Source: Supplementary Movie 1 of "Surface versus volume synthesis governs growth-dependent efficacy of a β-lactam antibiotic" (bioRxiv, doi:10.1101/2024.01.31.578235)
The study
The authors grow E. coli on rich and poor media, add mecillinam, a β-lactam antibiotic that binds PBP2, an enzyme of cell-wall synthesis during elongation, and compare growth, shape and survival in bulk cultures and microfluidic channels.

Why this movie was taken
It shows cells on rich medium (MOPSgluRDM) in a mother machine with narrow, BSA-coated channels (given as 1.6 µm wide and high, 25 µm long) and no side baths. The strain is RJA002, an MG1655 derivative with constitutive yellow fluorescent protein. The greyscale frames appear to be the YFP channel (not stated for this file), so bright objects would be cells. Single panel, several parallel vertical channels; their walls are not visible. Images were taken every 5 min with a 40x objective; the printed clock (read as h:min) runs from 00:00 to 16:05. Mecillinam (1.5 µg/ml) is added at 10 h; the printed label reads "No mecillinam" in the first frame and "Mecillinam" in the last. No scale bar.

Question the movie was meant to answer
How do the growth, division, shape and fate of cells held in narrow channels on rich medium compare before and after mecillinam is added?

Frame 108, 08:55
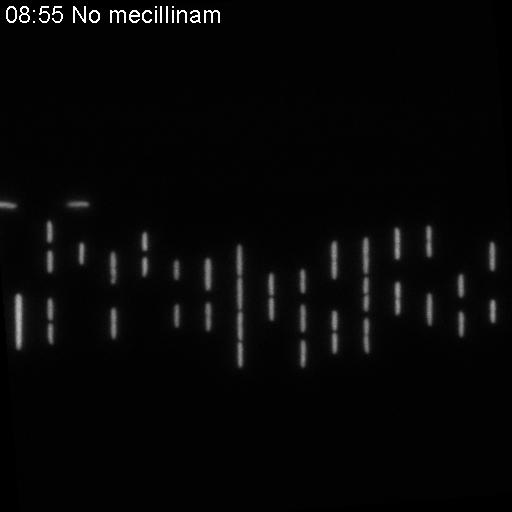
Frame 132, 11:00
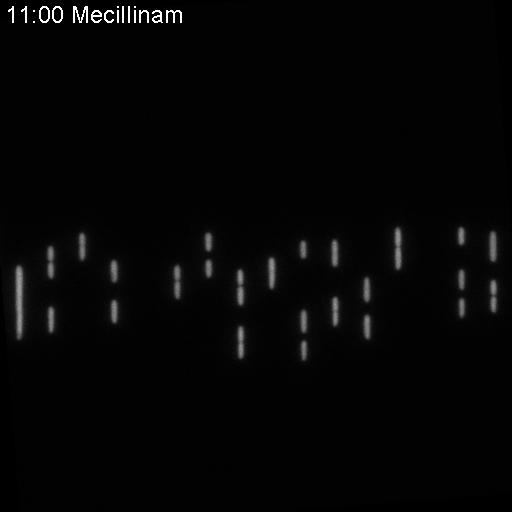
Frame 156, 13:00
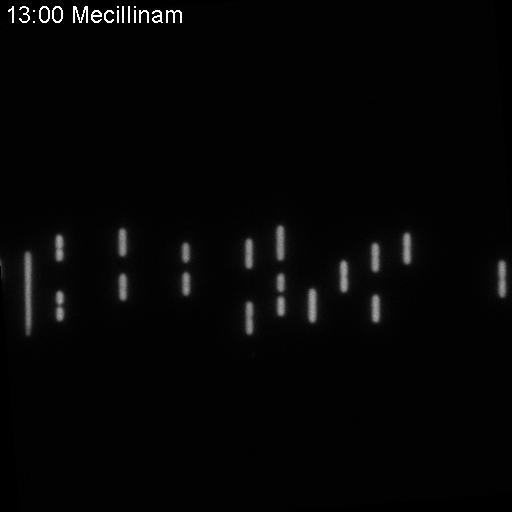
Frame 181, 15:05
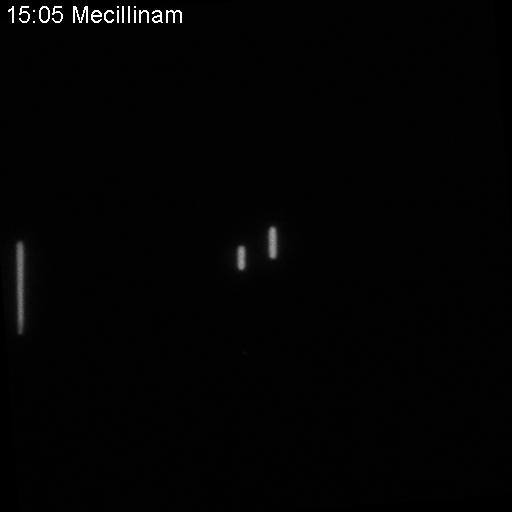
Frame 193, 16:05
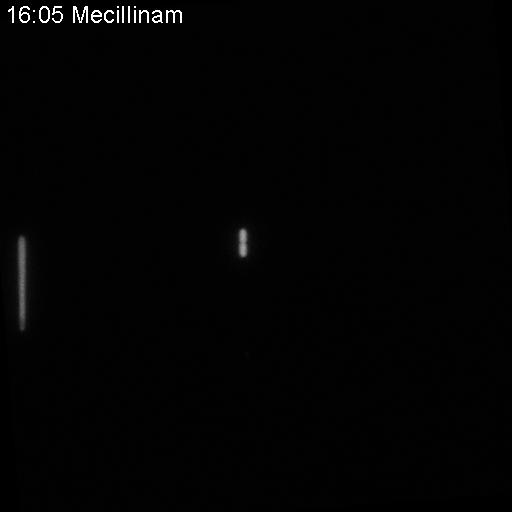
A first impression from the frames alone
Width rises about a third, then stops at one value while cells still slide freely. Seen: widening is near a tenth by 11:00 and about a third by 12:30, then stays flat and uniform to 16:05, without spheres or bulges. Cells at the plateau still change position and drift apart from their sisters, so they are not clamped. Inference: if a packed drug-free file spans the stated 25 µm channel, apparent plateau width including blur is roughly 1.3-1.5 µm, perhaps below the nominal 1.6 µm wall spacing. The limit may then be a new intrinsic width from partial PBP2 inhibition rather than the wall. Wall restraint remains possible because blur, scale and true channel width are uncertain.

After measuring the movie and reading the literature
Antibiotic-swollen bacteria stop widening at the channel walls
In all 11 narrow channels that still held growing bacteria, the cells became 21-43% wider within about two and a half hours of mecillinam and then held that width, most likely because they had reached the channel walls, as the authors say, and not because the drug gives them a new preferred width.

The decisive test, cell outlines and walls imaged together at several channel widths, cannot be run on these files. What follows is seen unless marked as inference.

Mecillinam blocks PBP2, so E. coli loses control of its diameter and swells. In these narrow channels the swelling stops, and the first reader asked whether the limit is the wall or a new width chosen by the cell.

The width change is real. Live-cell FWHM goes from 5.22 px to 7.09 px by about 12:30. It rose in 11 of 11 channels that still held live cells; 10 of 11 settle at 7.00-7.29 px, the other (four detections) at 6.61. The plateau slope is 0.009 px/h, and 0 of 349 detections exceed 7.6 px. The leftmost filament does not widen in the same frames, so focus or display scaling is not the cause. That cells slide freely is less secure: they still drift apart, with scatter that may be lower than before drug, but the intervals overlap.

The intrinsic-width reading is opposed by the paper's own controls. With the same medium and dose but open side baths, 5 of 5 channels show no plateau, as Fig 5c plots. Unconfined cells beside the narrow channels are about 2.3 um wide (Fig 5d). In Movie 4, after three hours of drug, the wall lines weaken on both sides of 3 of 3 cells compared with empty stretches. I infer that cells fill the channel; no drug-free cell was available for contrast. The reader's sub-channel width is an apparent FWHM; a cylinder fit gives 8.5-8.95 px, about 1.4-1.5 um at an inferred scale.

Some measurements do not help. Lateral jitter was tiny before drug and did not clearly fall. Row wobble fell, then returned in the last 12 objects. Just before drug the lateral excursion was 0.85 px, less than the 1.9 px gained. Poor-medium cells end near the same width under one blur setting but not another. Fig 5d gives confined cells at 1.1 um, against 1.55 in Fig 5b.

The paper reports the result: Fig 5b plots the rise and plateau, and its legend says cells spread to fill the channels. Supplementary Figure 3, labelled poor medium, shows mean curves that look the same as Fig 5b, so it is not independent support. Nearest other work set cell width with A22 and channel width (PMC7576201). Nothing of substance is left as new. Wall restraint: about 85% likely.

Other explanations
A. New intrinsic width set by partial PBP2 inhibition, cells not touching walls: about 8%. For: Fig 5d confined width of 1.1 um, unchanged on exit; cells still slide; one fit setting puts poor-medium cells narrower (7.4 vs 8.5 px); lateral jitter did not clearly fall. Against: no plateau in 5 of 5 side-bath channels at the same dose and medium; wall lines weaken along 3 of 3 cells. Side baths are a different device (1.4 um channel), so device effects are not fully excluded, but unconfined cells in the narrow device also swell (Fig 5d).

B. Drug loss or adaptation ends widening at about 2.5 h: about 4%. Against: continuous flow, stated half-life over 6 h, and movie 2 cells widen past 13 h on the clock. Drug concentration inside the channels was not measured.

C. Focus, blooming or display artefact: about 2%. Against: leftmost filament constant in the same frames, no saturation.

D. Selective loss of cells flattens the mean: about 1%. 4 of 15 channels emptied before the plateau, but 9 of 9 channels with cells both early (148-158) and late (159+) changed by less than 0.2 px.

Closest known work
Nearest: the source preprint 10.1101/2024.01.31.578235 (opened): same movie, same rise and plateau, attributed to filling the channel. Left as new: only per-channel numbers and the checks against the intrinsic-width idea.
PMC7576201 (opened, passages): E. coli with the MreB inhibitor A22 in PDMS microchannels 0.8-2.8 um wide, used to set cell width by channel width. Same principle; differs in drug, chip and question (division time).
PMC12528386 (opened, passages): A22, MreB mutants and mechanical compression widen cells; A22 widening is faster at higher dose; mecillinam cited as widening cells. Differs: no side-walled channels and no plateau at a wall.
Other hits were seen only as titles and openings.

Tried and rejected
Whole-cell lateral jitter as a gauge of gap closure: about 0.05 px before drug and not clearly lower after; uninformative, and the fitted per-frame offsets absorb part of it. Position against one wall: no shift of live cells relative to the leftmost filament beyond about 0.1-0.15 px, so widening is symmetric. Single-object axial tracking mixes growth, expulsion and drift. Movie 3 FWHM is inflated by saturation; the masked fit depends on assumed blur. Object segmentation of movie 2 failed in most packed frames, so file width per channel was added. Micrometre scale is uncertain, so ratios were preferred.

